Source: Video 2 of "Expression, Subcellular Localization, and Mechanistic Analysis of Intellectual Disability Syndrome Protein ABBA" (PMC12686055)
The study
The authors ask which brain cells express ABBA (MTSS2), an I-BAR domain protein that binds plasma membrane and actin, where it sits inside cells, and how it acts in dendrites. Cultured rat hippocampal neurons are transfected to overexpress tagged proteins.

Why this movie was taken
It is part of the live description of ABBA dynamics in neurons, with no drug treatment described. It shows a segment of a hippocampal neuron by live confocal imaging at 37 °C. Three panels, left to right: GFP-ABBA (green), RFP-LifeAct (magenta, filamentous actin) and the merge (overlap looks whitish). The text and frame labels say RFP-LifeAct, but the figure legend says mCherry-actin. Frame interval, total time and scale are not given for the movie.

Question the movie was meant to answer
Where is ABBA in the dendrite over time, compared with actin, and how does this relate to any changes in the dendrite's shape?

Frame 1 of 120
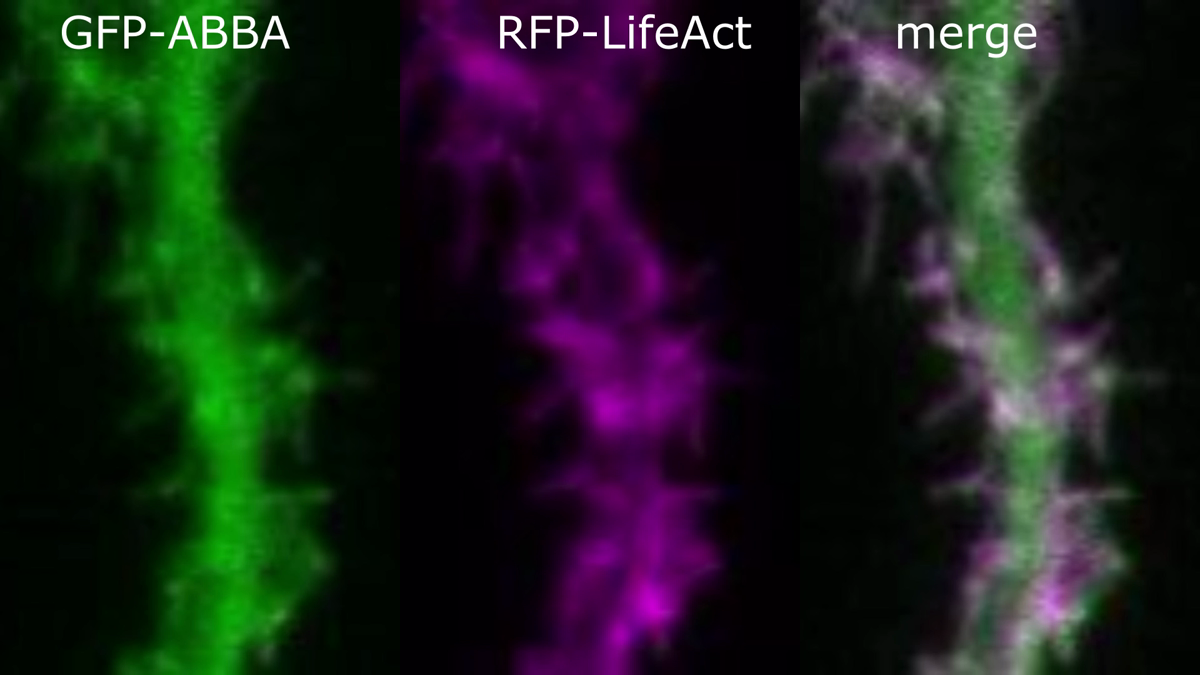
This dendrite segment has a shaft, normally supported mainly by microtubules, and an actin-rich cortex that pushes out filopodia and small membrane veils, the flexible structures from which young dendrites sample their surroundings and, in some cases, form spines. In other work, ABBA's I-BAR domain binds PI(4,5)P2-rich membrane and favours the outward curvature of a protrusion, while its WH2 motif binds actin monomers, so it could couple membrane shape to actin assembly. The movie asks whether ABBA follows, precedes or ignores actin as the dendrite's edge remodels.

At the start, the neuron already has a richly decorated edge: thin filopodia project from both sides, and a broader, veil-like expansion with fine processes lies beside the upper shaft. LifeAct marks filamentous actin in uneven patches along the shaft's margins and at the protrusion bases, leaving parts of the core dim. GFP-ABBA fills the shaft, probably in part as a soluble overexpressed pool, but also enters the filopodia and edge folds, where the two signals overlap. ABBA is therefore present where membrane bends outward, though thick shaft cytoplasm inflates its apparent abundance there. One frame cannot show whether ABBA is enriched at these membranes or which protrusions are growing.

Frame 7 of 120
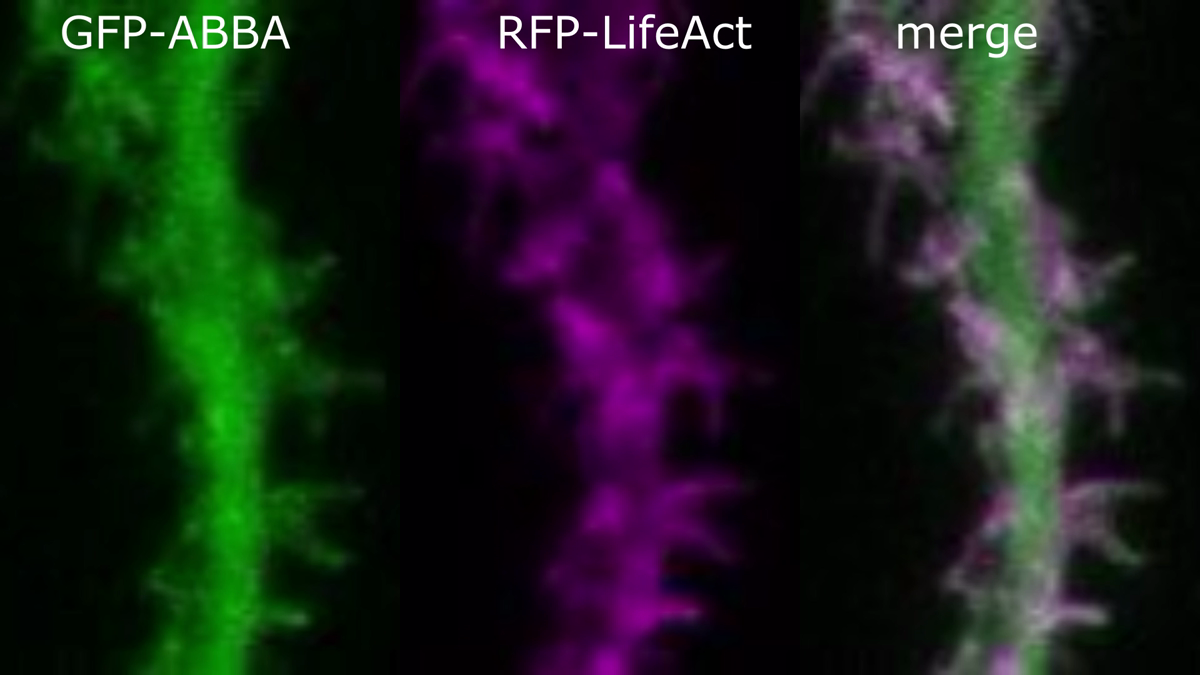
The dendrite is remodelling its actin-rich edge while the shaft keeps its overall course. Along the lower shaft, a broad fold with a strong LifeAct patch has given way to separate finger-like protrusions, while on the opposite side the thin filopodia are lost or much shortened. Probably the branched actin network that spread the fold disassembled or retracted, leaving narrower strands that hold out the fingers. In other neurons, dendritic filopodia keep branched actin and filaments of mixed polarity rather than one tight parallel bundle (PMC9998662), so folds and fingers may differ more in width than in network type; a small shift in focus could exaggerate the difference. The veil beside the upper shaft has also rearranged, though a long process hanging from it persists.

GFP-ABBA is present in the newly resolved fingers together with LifeAct, while the shaft remains filled with ABBA and comparatively poor in actin. ABBA thus occupies the remodelled membrane, consistent with an I-BAR protein at outward-curved tubes, but its soluble pool could also fill them. The change arrives as one jump between repeated images, so neither its speed nor whether ABBA or actin came first can be read.

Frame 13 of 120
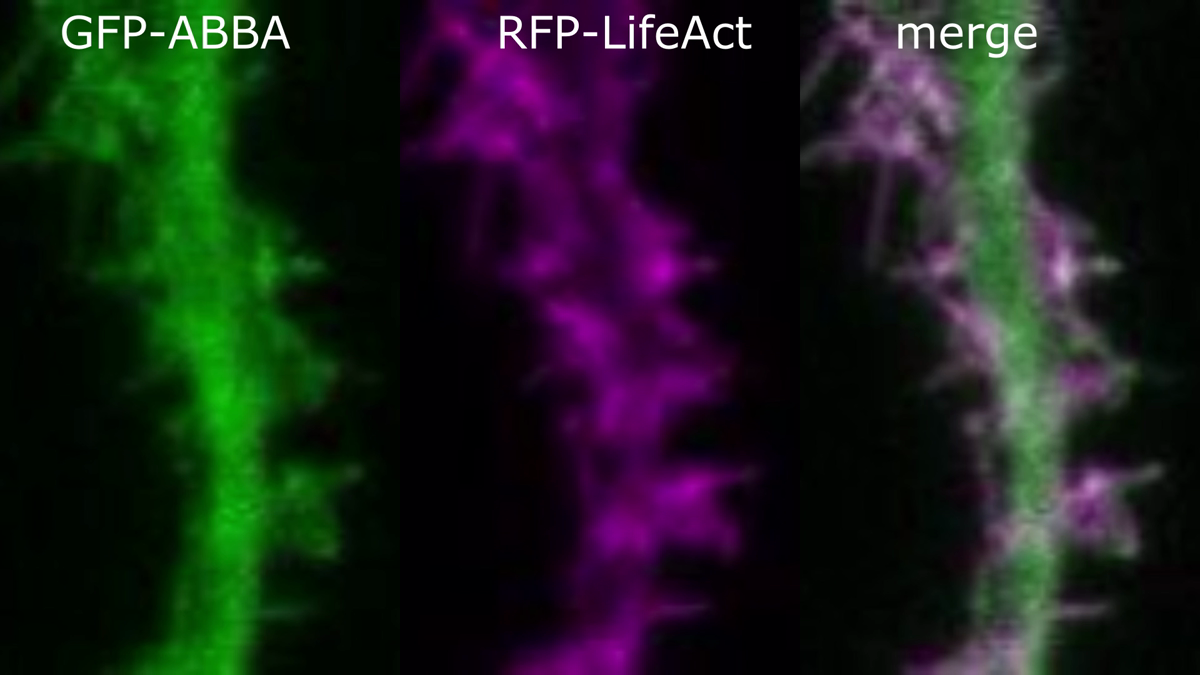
The dendrite turns its fingers back into a broader, actin-filled fold, so fold and filopodia look like interchangeable states of one active patch of edge. On the lower shaft, the gap between the two fingers has filled with LifeAct-rich membrane, their tips now projecting as corners. Probably new branched actin spread the membrane between them, as in ruffles of other cells, although fingers folding together could look similar. Just above, the hooked protrusion has become a compact actin patch, while the looped processes on the opposite lower side have largely gone.

GFP-ABBA follows this reshaping: it enters the re-formed fold and extends to its corners, and outlines the outer rim of the compact patch while LifeAct dominates the interior. A soluble pool would not readily explain that rim, which hints at membrane binding, though movement between channel acquisitions could mimic it. Both proteins also concentrate at the base of a shortened protrusion higher up. Their order of arrival remains unresolved.

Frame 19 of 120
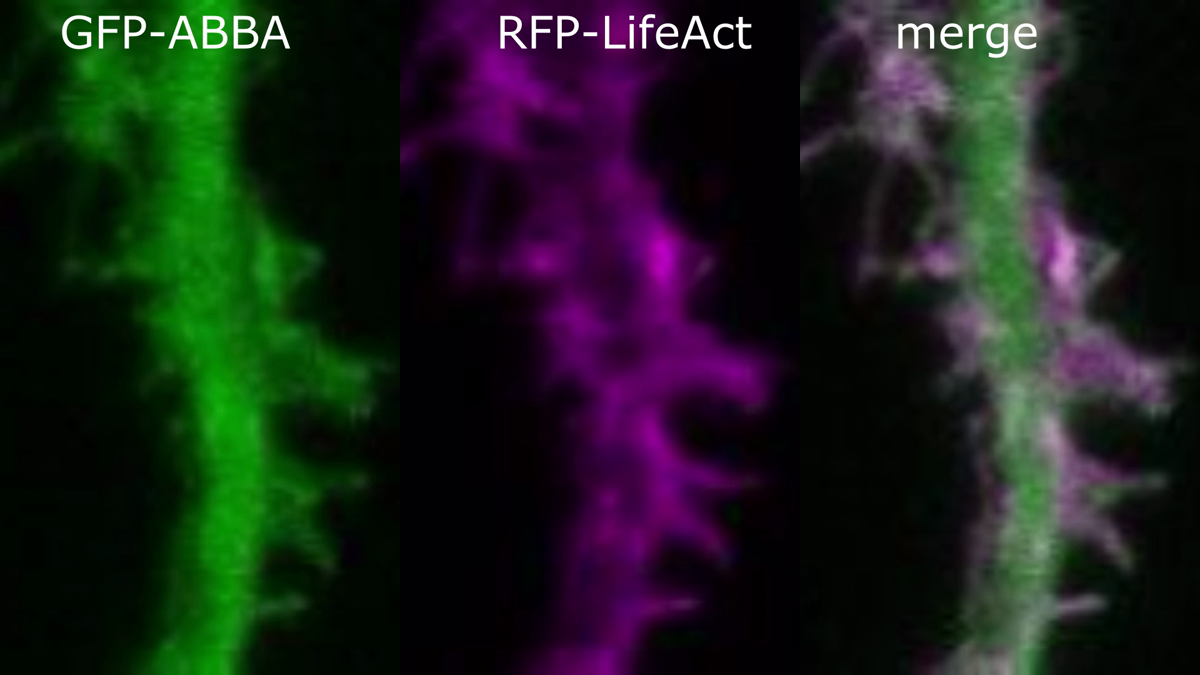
The dendrite shifts its actin-driven outgrowth from one patch of edge to the next. The compact patch above the lower fold has extended into a broad, LifeAct-filled arm with small processes at its tip, while the fold itself has opened into two tapering fingers again. This second return to fingers supports the idea that fold and fingers are alternate states of one site. Branched actin probably pushes out the arm while the fold's network thins between the two fingers. On the opposite side, a filopodium has lengthened and the actin patch below it has weakened, so protrusion is controlled locally.

GFP-ABBA enters the new arm without a clear hotspot there. Higher up, LifeAct concentrates in a streak along the shaft, whereas ABBA outlines a small angular veil beyond it, where LifeAct is faint. This again suggests ABBA on membrane outside the densest actin, though movement between channel acquisitions remains possible. The change again arrives as one jump, hiding any order of recruitment.

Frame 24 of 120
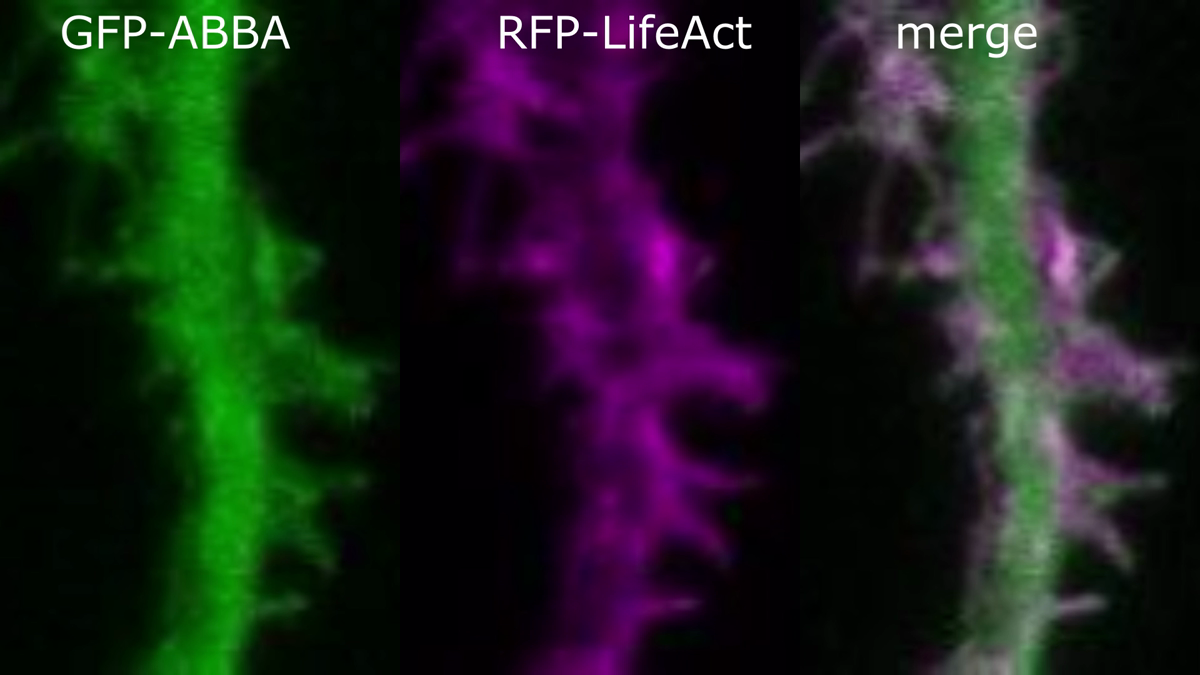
The dendrite shows no new behaviour here: the broad arm, the two tapering fingers below it and the small angular veil higher up keep the same shape, and GFP-ABBA and LifeAct keep the same distribution within them. Because even the fine texture of the signal repeats, this is almost certainly one acquisition held over several movie frames, so the stillness does not show that these protrusions have stabilised or that their actin has stopped turning over.

The neuron's real changes are therefore sampled only at the jumps between held images. Assembly and retraction probably continue between those samples, which leaves open whether ABBA reaches the arm before, with or after actin. ABBA's outline of the veil beyond the dense LifeAct streak likewise remains a single observation, and its persistence here adds no support for stable membrane binding.

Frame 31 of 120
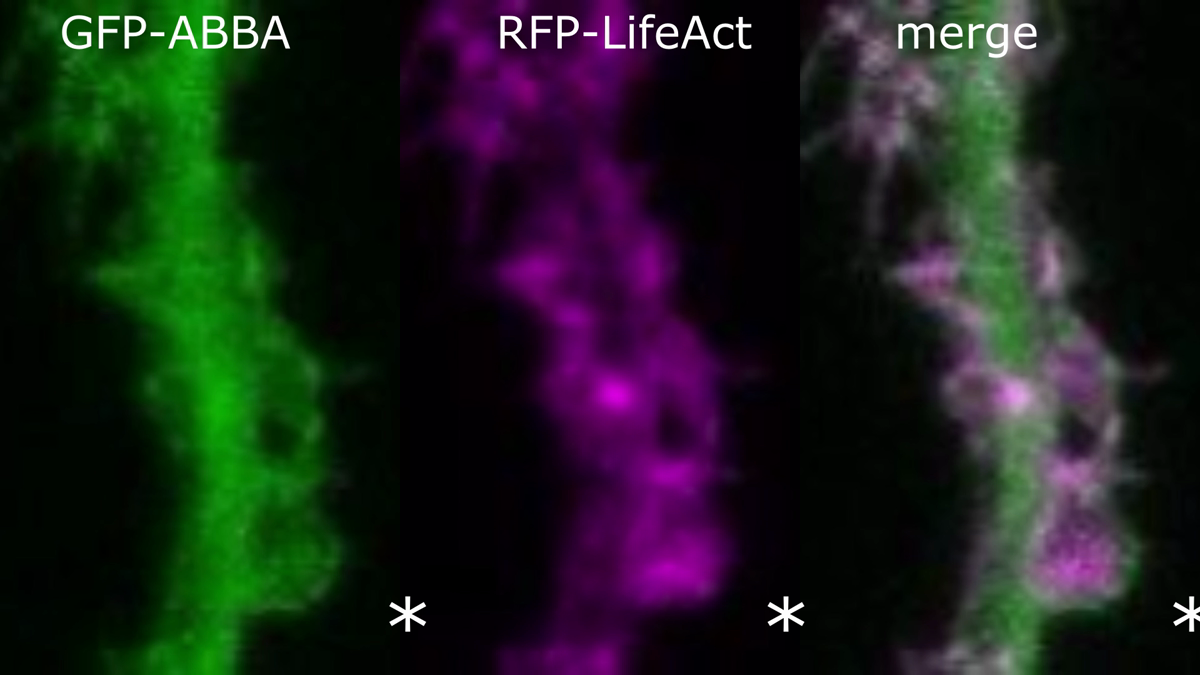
The dendrite spreads its spiky edge into broad expansions, in two steps. First the arm shortens into a small spiked veil and the lower fingers shrink, while LifeAct gathers in a dense streak along the shaft margin at their bases. Then the streak is gone, a compact LifeAct spot sits over the shaft near its former level, and two expansions occupy this side: a curved membrane band around a dark gap, still bearing two fine filopodia, and a rounded, LifeAct-rich lobe below. Probably branched actin now spreads the membrane as a ruffle, perhaps reusing actin from the streak, though one sampled sequence cannot show that.

GFP-ABBA runs along the band and extends fairly evenly to the lobe's outer edge, whereas LifeAct peaks inside the lobe and falls toward that edge. The lobe's ABBA-dominated rim therefore comes from actin thinning outward more than from ABBA accumulating there, so it fits membrane binding without proving it; a small displacement between channels would exaggerate it. The asterisk beyond the lobe appears while the dendrite image is held unchanged, so it is an annotation and no evidence of a stimulus.

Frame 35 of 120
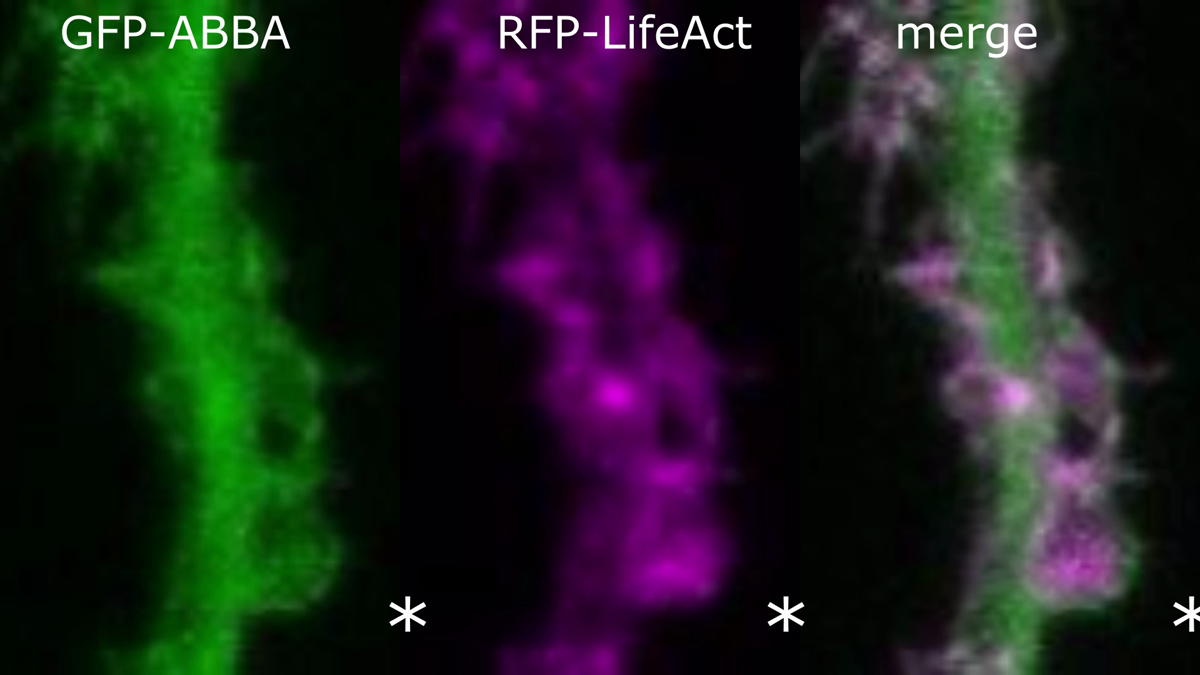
The dendrite shows no new remodelling here: the curved membrane band, the rounded lobe below it and the compact LifeAct spot over the shaft are all unchanged. As before, this is one acquisition held over several frames, so it says nothing about how long the ruffle-like expansions last or how fast their actin turns over, and the balance of GFP-ABBA and LifeAct at the lobe's edge gains no independent support.

The two fine filopodia on the band, near its middle and at its lower end, both carry faint GFP-ABBA and LifeAct, so the dendrite holds broad expansions and thin spikes side by side rather than switching wholly from one to the other. Probably branched actin fills the expansions while narrower actin strands support the spikes, with ABBA present on both kinds of outward-bent membrane.

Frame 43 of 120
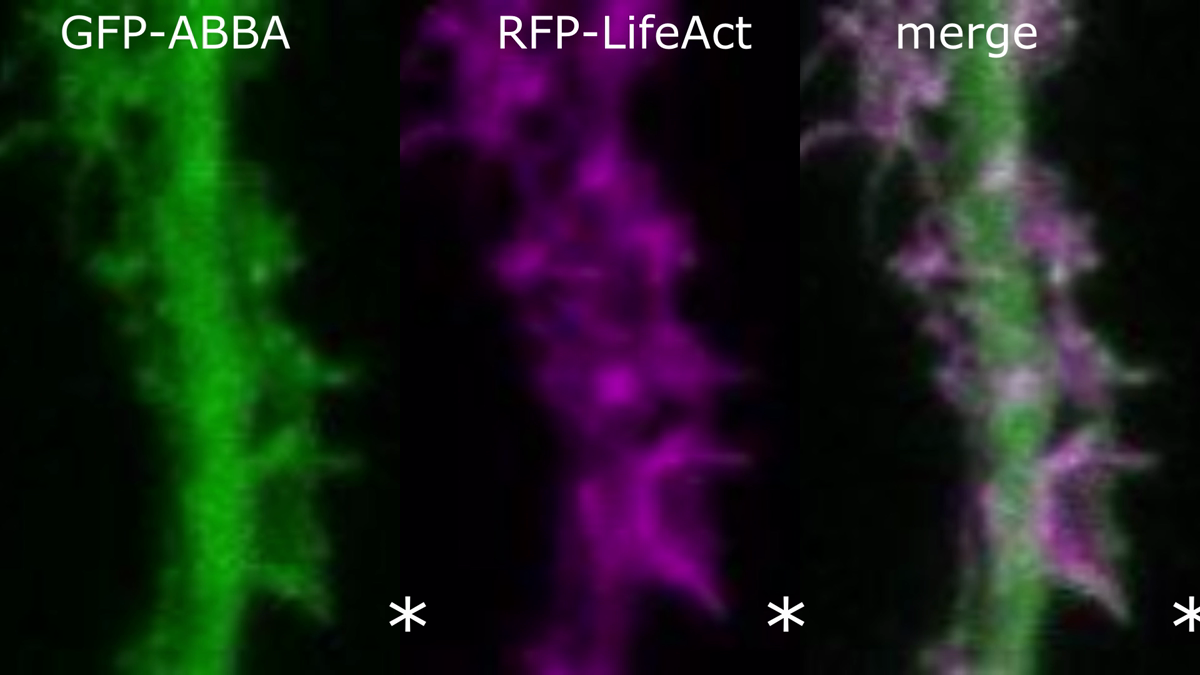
The dendrite breaks its ruffle-like expansions back into actin-supported spikes, then joins two of them by a thin membrane sheet. First the curved band opens and a LifeAct-dense finger pushes out at its lower end, while the rounded lobe persists beside it. By the next sampled state, the lobe has become an angular web between two LifeAct-rich ribs, the upper ending in a filopodium and the lower in a tapering spike. Probably denser actin strands form these ribs while a sparser network supports the membrane between them, although a fold seen edge-on could also look like a rib.

GFP-ABBA follows both ribs, spreads evenly through the web to its outer edge, where LifeAct is weaker, and is relatively prominent toward the tip of the short filopodium above, which fits ABBA binding at outward-bent membrane. On the opposite side, LifeAct fades from the long hanging process in both new samples although it was clear there before, while faint ABBA remains. ABBA can therefore stay on a process that has lost most of its filamentous actin. The compact LifeAct spot over the shaft spreads into a transverse bar, then is compact again but dimmer, so actin there is remodelling too.

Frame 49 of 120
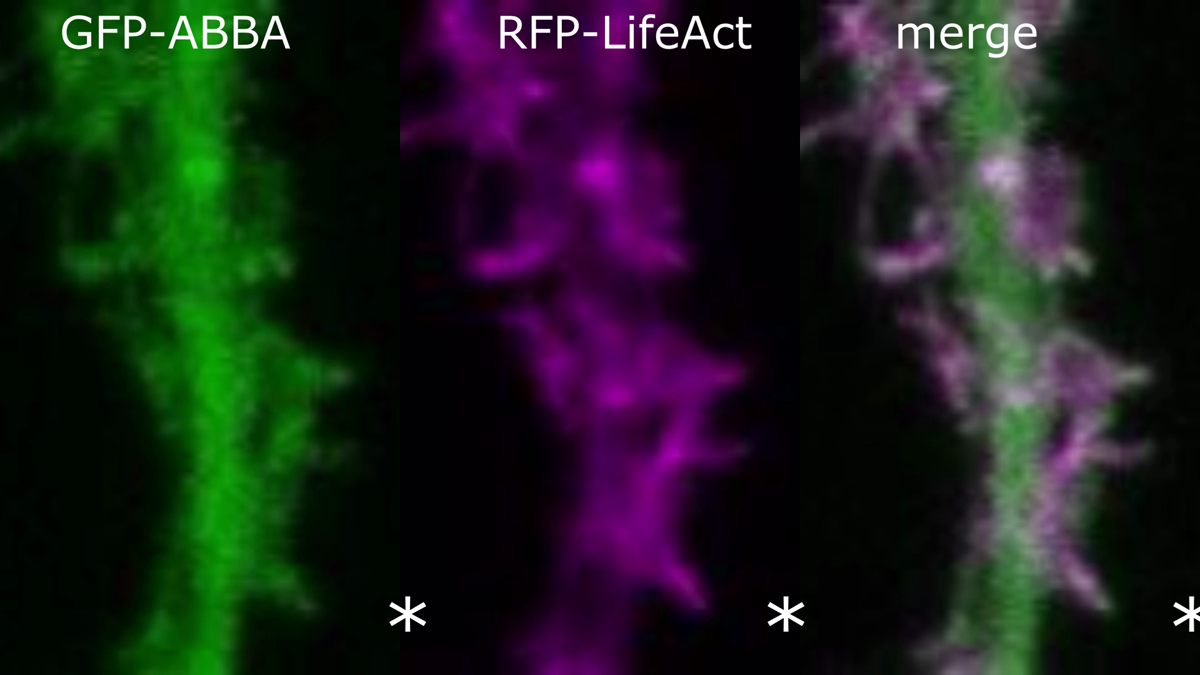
The dendrite withdraws or folds the membrane web while keeping the actin ribs that framed it. The upper filopodium and lower spike persist, but LifeAct now runs as a narrow band along the shaft margin between them, with little GFP-ABBA left where the web's outer edge had been. Probably the sparse network in the web collapsed while the denser ribs survived. Just above, the short filopodium gains a broad, LifeAct-rich triangular base, and ABBA still reaches its tip.

On the opposite upper side, the long hanging process now meets a LifeAct-dense foot, enclosing a gap. LifeAct has returned to this process after fading from it in the two preceding samples, and ABBA was present throughout. Actin has therefore probably re-entered a process that ABBA had not left, rather than ABBA arriving first, though a focus change could contribute. The lower spot over the shaft weakens as one higher up brightens in both channels, possibly a protrusion seen end-on.

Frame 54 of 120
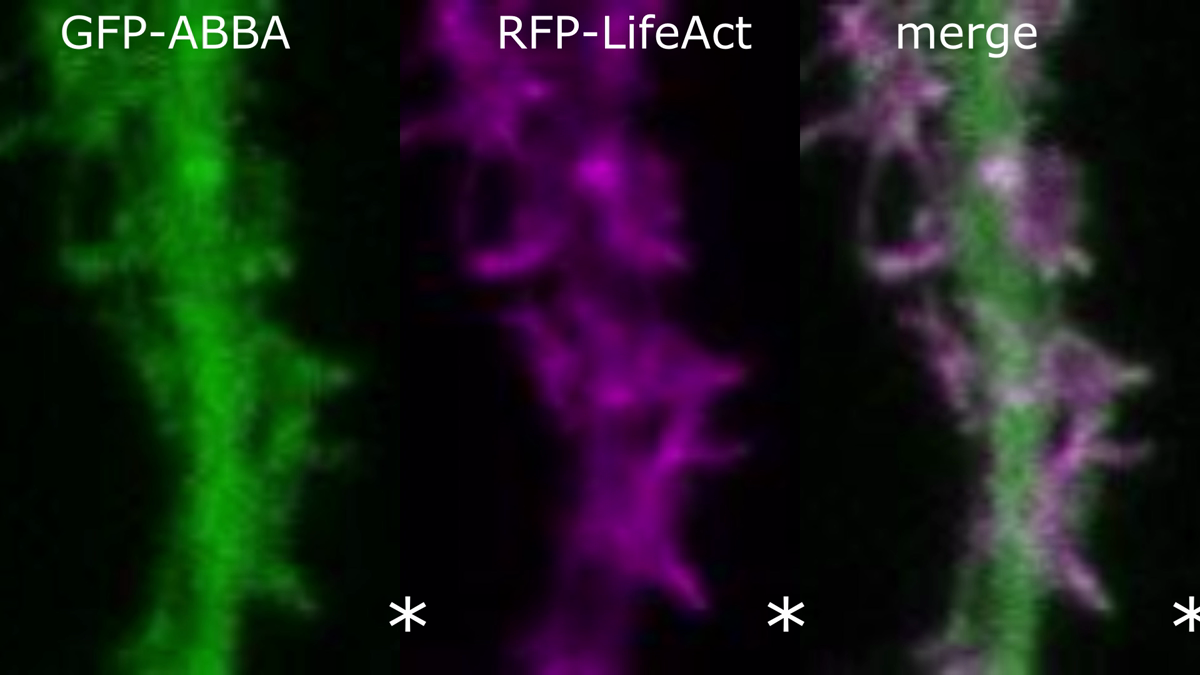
The dendrite shows no new remodelling here: the triangular protrusion, the two actin ribs below it and the closed loop on the opposite upper side all repeat unchanged in both channels. This is again one held acquisition, so it does not show that the ribs are stable or that the loop's contact with its LifeAct-dense foot lasts.

The held state does show where the two proteins differ. LifeAct dominates the ribs, while along the triangular protrusion and the small veil above it GFP-ABBA and LifeAct stay nearly balanced until the outermost tip or corner, where ABBA exceeds LifeAct. A soluble pool would follow cytoplasmic volume, so ABBA at a thin tip could mean membrane binding. But the excess lies mainly along the outward edge on this side of the dendrite, with no similar gain on the opposite side, which is also what a small displacement between the channels would produce. Membrane binding therefore remains possible rather than shown.

